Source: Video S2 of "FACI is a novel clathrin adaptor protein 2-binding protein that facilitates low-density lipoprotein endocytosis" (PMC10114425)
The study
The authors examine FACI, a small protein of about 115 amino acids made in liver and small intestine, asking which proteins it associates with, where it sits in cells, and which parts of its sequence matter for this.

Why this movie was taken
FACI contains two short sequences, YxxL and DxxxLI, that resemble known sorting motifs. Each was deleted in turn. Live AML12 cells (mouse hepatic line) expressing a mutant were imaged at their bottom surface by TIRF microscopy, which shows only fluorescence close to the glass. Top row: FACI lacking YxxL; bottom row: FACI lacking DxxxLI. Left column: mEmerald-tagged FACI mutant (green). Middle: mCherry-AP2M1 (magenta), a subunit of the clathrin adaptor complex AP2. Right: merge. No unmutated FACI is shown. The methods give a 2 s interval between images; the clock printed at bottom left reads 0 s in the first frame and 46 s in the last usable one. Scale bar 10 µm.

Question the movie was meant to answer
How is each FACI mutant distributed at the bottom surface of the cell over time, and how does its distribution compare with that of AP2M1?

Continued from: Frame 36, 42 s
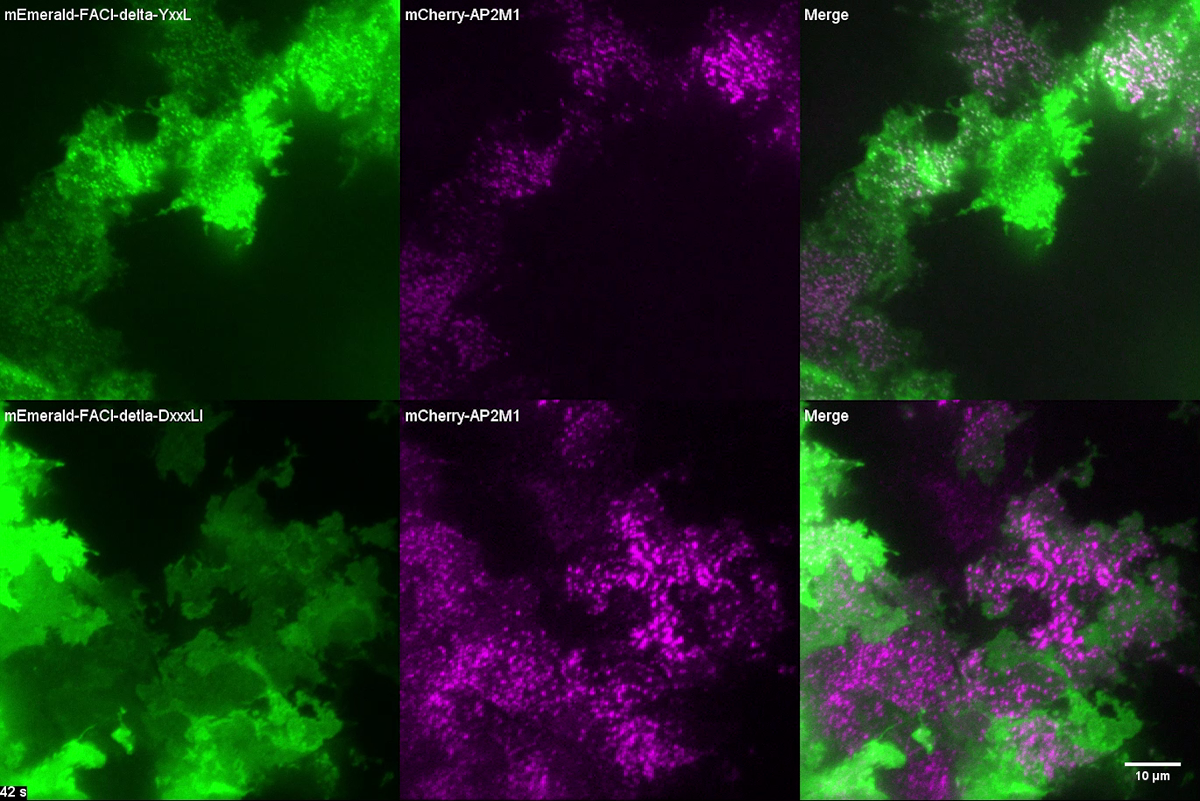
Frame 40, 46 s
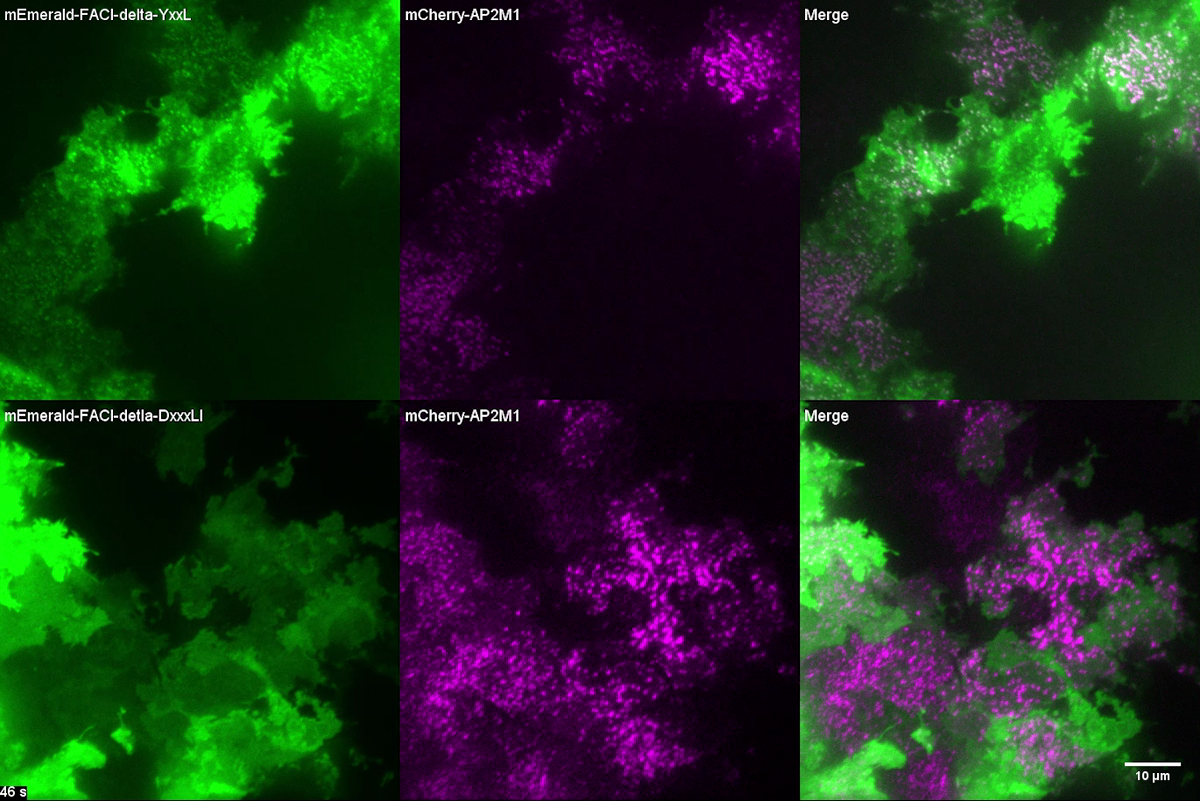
AP2 sites stay in place over the final 4 s, and neither FACI mutant visibly redistributes. Over the whole 46 s, roughly three-quarters to four-fifths of the starting AP2M1 sites remain detectable, while a minority fade and new ones form. Because 46 s is shorter than many coated-pit lifetimes, the case for flat lattices stays tentative, and the fading sites cannot be assigned to internalization.

The lasting contrast answers the movie's question. FACI lacking YxxL is about 20% brighter at AP2M1 sites than just around them, and it has gathered where AP2M1 sites formed and declined where they faded, so YxxL is not required for this clustering. FACI lacking DxxxLI covers the lower membrane broadly, is only about 1% brighter at AP2M1 sites, and on average does not change as sites come and go. The simplest reading is that DxxxLI lets AP2 concentrate FACI, probably as cargo or a bound partner, while other parts of FACI hold it at the membrane. AP2M1 would then mark the whole complex rather than the contact itself. Unmutated FACI imaged with AP2M1 is still needed to judge how fully the YxxL mutant keeps normal clustering.

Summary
AP2 gathers on the lower membrane of these hepatic cells, where it recruits clathrin and captures cargo. In other systems, AP2 reads YxxΦ and [D/E]xxxL[L/I] signals at separate sites [PMC7375805], the first on μ2 (AP2M1) and the second on α–σ2. Removing each FACI motif tests which one links FACI to AP2 sites.

At 0 s, AP2M1 is already punctate in both rows. FACI lacking YxxL covers the membrane but is also grainy, with fine spots, whereas FACI lacking DxxxLI spreads almost evenly to the cell margins. This contrast holds to 46 s. Most AP2M1 sites keep their places, and roughly three-quarters to four-fifths of the starting ones are still detectable at the end. A minority exchange: one punctum below the crowded lower-row cell fades between 12 and 20 s, and a new site forms at the edge of the cell bordering the gap by 24 s. FACI lacking YxxL appears and fades with such sites; FACI lacking DxxxLI generally does not.

The system was therefore a stable array with slow exchange, in which AP2 sites probably retained or recaptured FACI only when DxxxLI was present. Internalization cannot be told from disassembly, and exchange of single molecules would be invisible.

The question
FACI lacking YxxL stays broadly on the lower membrane with fine spots that tend to coincide with AP2M1 puncta. It is about 16–21% brighter at AP2M1 sites than just around them, in four separate groups of cells. FACI lacking DxxxLI remains broad and smooth, with an excess of only about 1% at AP2M1 sites. These figures come from the displayed brightness, so they compare the mutants rather than measure bound protein.

The movie answers clearly that the distributions differ, that the difference persists for 46 s, and that only FACI lacking YxxL follows AP2M1. Bleed-through is unlikely, since very bright FACI gives almost no AP2M1 signal and crowded AP2M1 gives almost no FACI pattern. The brightest cells could still hide spots. DxxxLI probably supports clustering at AP2 sites, but direct binding is not shown. Unmutated FACI is absent here; in a companion movie of the same study it forms spots that match clathrin, without AP2M1 for direct comparison.

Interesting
1. FACI lacking YxxL joins AP2 sites as they form. Across the upper row, FACI contrast rose at arriving AP2M1 sites and fell at fading ones, while FACI lacking DxxxLI stayed flat on average at both. This argues against fixed membrane folds. My confidence is moderate to high that they change together, and low on which comes first. Faster imaging of sparse sites with a plain membrane marker would test the order.

2. AP2 sites differ between cells: one lower-row cell and the AP2M1-bright upper-row cell have large, curved or clumped clusters that mostly keep their outlines, while others have finer puncta. Clusters therefore occur with either mutant. They could be flat clathrin lattices, which in other cells can be long-lived [PMC5511353], crowded pits or an effect of AP2M1 overexpression. Ten-minute imaging of endogenously tagged AP2, followed by electron microscopy, would test it.

3. AP2M1 remains well assembled, and new sites still form, where FACI lacking DxxxLI is not visibly concentrated. AP2 assembly probably does not require FACI clustering, but endogenous FACI could contribute. My confidence is moderate. FACI knockout, with AP2 site density, lifetime and cargo uptake measured, would test this.

